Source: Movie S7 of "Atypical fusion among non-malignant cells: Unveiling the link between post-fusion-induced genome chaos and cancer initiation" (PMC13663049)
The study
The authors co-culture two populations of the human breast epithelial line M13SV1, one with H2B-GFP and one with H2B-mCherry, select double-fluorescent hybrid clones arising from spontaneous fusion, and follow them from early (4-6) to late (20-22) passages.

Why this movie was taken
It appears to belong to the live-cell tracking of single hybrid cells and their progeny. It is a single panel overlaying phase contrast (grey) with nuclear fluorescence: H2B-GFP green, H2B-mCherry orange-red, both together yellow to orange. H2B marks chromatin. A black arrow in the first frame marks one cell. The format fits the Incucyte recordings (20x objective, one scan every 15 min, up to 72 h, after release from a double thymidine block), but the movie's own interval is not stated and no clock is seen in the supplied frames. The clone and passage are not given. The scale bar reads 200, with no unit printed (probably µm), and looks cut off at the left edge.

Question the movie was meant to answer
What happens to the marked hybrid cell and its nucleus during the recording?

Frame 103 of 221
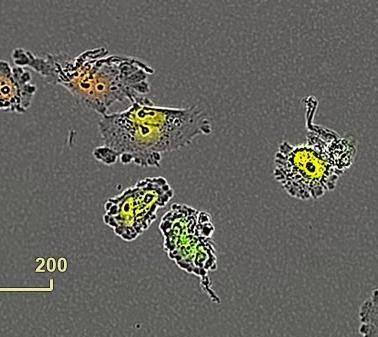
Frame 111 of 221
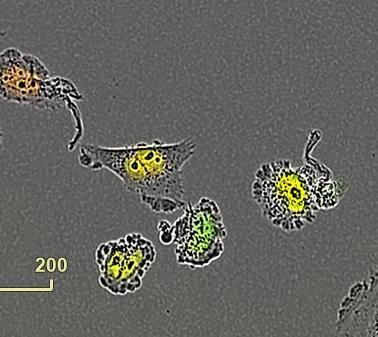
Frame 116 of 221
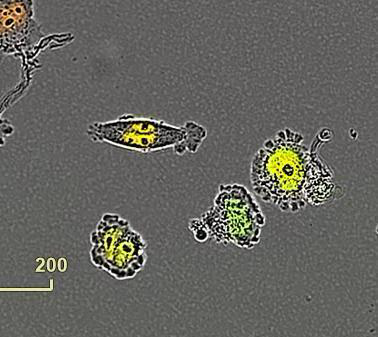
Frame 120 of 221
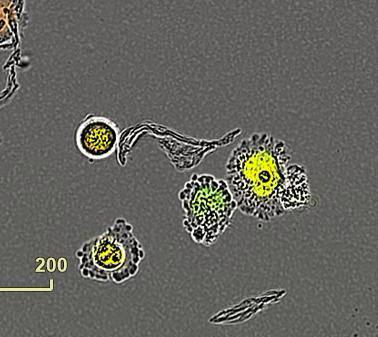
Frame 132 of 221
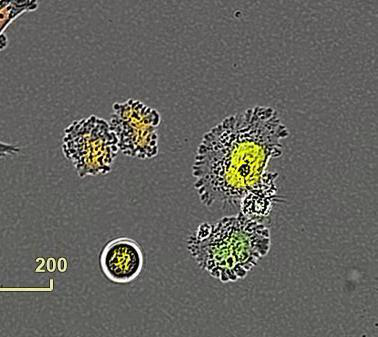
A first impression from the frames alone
The nucleus enlarges without mitosis, mostly in one burst just after the cell re-spreads. The frames show one H2B-positive nucleus, no division, and by my notes about 1.6 times the frame-111 area at 132 but only about twice at 220. Growth is therefore front-loaded into about 20 frames and then slow. That burst overlaps the neighbours' mitoses (124 and 133), so the cell may have skipped a division while going on to replicate. It also overlaps flattening, so DNA gain is an inference. Displayed H2B did not dim as simple flattening should make it, but the display may be saturated. The burst-then-plateau shape separates the explanations: an endocycle predicts stepwise gain in integrated H2B and DNA, flattening predicts area that follows cell spread.

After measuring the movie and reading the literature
Nucleus swells fast as the cell re-spreads
One fused breast cell that had rounded up for hours spread out again, and its single nucleus more than doubled in visible area without dividing, mostly in a short burst; the movie cannot tell flattening of the nucleus from real growth or extra DNA copying.

No test here can decide the cause. Nuclear height, DNA content and raw H2B are not in the movie, and the brightness check that could be run went against simple flattening.

The marked cell carries both histone labels. It draws in from about frame 25 and sits as a bright dome with a blebbing skirt, a dying cell stuck to it, until about frame 90. It then re-spreads and shows no mitosis in frames 97-220, while two neighbours divide near 124 and 133.

The first reader's measurement holds for this one cell. The nucleus has about 690 pixels while domed, 824 at frames 105-111, 1519 at 128-136 and 1918 at 205-215. The rate breaks at frame 132-133, from about 28 to 4.4 pixels per frame, at two thresholds; nearly two thirds of the gain is early, even against the state before rounding.

The area does not follow the footprint. Footprint more than doubles from frame 43 to 103 with little nuclear change, is flat during the fastest nuclear rise (110-118), and is unrelated after 145. What does change in the burst is the beaded dome, which clears into a flat cell. Most of the apparent brightening is loss of that texture; on mid-grey pixels the signal neither rose nor dimmed with area, and dimmed only after frame 151.

In S9, two rounded cells show the same front-loaded gain as they re-spread, 1268 to 2177 pixels for the pair in 20 frames, then slower, again without dimming. So 3 of 3 re-spreading interphase cells in 2 movies share the shape. In S6 one already spread cell grows fourfold with no burst. Against a general rule, 0 of 4 daughters that re-spread after mitosis kept an early jump. One of those four did reach about twice its starting area within one interphase, so doubling can occur without an extra cycle but is not shown to be usual.

I put shape change as the main cause of the burst at about 0.45, real nuclear growth at about 0.35 and optical change at 0.15. A possible endocycle may underlie the missing division and large final size; replication is untested. Mitotic slippage while domed is unlikely but not excluded.

The authors already caption the movie as endocycle and plot only population sizes. The nearest papers opened describe constant-volume flattening to a limit and fourfold nuclear growth in FUCCI-tracked endoreplicating cells. What is added is one time course, and a caution: area here is a poor measure of DNA.

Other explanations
1. Real nuclear growth, with or without DNA replication (endocycle): about 0.35 as main cause of the burst; about 0.5 that some DNA gain occurs somewhere in the movie. For: no dimming in S7's burst or in S9; no mitosis for at least 123 frames (97-220) against about 90 per neighbour cycle; final nucleus larger than every neighbour measured (up to 1,201 px); authors call it endocycle. Against: x1.5 in 8 frames (2 h if 15 min/frame) is quick for S phase; no DNA measure; S7 displayed sum is flat after 141. 
2. Tilt, focus or optical texture: about 0.15 for the fastest step. For: area, chroma and texture change together (texture with area rho -0.63, chroma with texture -0.83). Against: the outline visibly widens, two thresholds agree, the gain lasts 100 frames, background is unchanged. 
3. Mitotic slippage in the domed period, about 0.05. Against: blebbed skirt persists, nucleolus-like spots at frames 56, 64, 86; fluorescence is 24-55 at radius 15-18 px, where 4 mitotic neighbour images give 2-24. Frames 40-78 are not fully resolved. S8 shows a failed mitosis is visible and leaves several nuclei. 
4. Fusion with or uptake of the attached dying cell, under 0.03: it still looks separate to the end.

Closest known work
Nearest: PMC8730821 (passages opened): nuclei of spreading fibroblasts flatten early, at constant volume, to a limiting shape after which more spreading has no effect. Same: rise, then insensitivity to footprint. Differs: 3D shapes there; here the nucleus lags the footprint, and no dimming was seen. 
PMC5177773 (passages opened): FUCCI-tracked ovarian cancer cell, two replication rounds without mitosis, area x4 (152 to 610 um2). Differs: drug-induced, cell-cycle reporter. 
PMC13663049 (opened): same cell, labelled endocycle, no kinetics. 
PMC6726894 (passages opened): nuclei flatten before S in HeLa, and flattening promotes S entry. 
PMC9957731 (passages opened): endoreplicating giant cells with cell-cycle reporters. 
PMC13672370 (title and opening only): routes to genome doubling. 
Left as new: only the area time course of this cell and its lag behind the footprint.

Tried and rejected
Integrated displayed H2B as a DNA proxy: rejected (clipped overlay with phase texture). Exposure, splice or duplicate artefact at the burst: none. Area simply following footprint: rejected for 43-105, 110-118 and after 145. My first reading of the brightness rise as signal: mostly texture. My claim that a doubling in one interphase is ordinary: narrowed. Only 1 of 4 daughters clearly did it (about 540 to 1,201 px, frames 128-214; identity checked by eye); the other orange one reached about 750-800 by 176-190, and the lower pair stayed near 470-600 at 168, with later masks incomplete. First daughter tracking merged cells. S9 footprint after 187 is invalid and masks before about 97 lose area. Literature searches found no paper on such a burst in endocycling human cells.

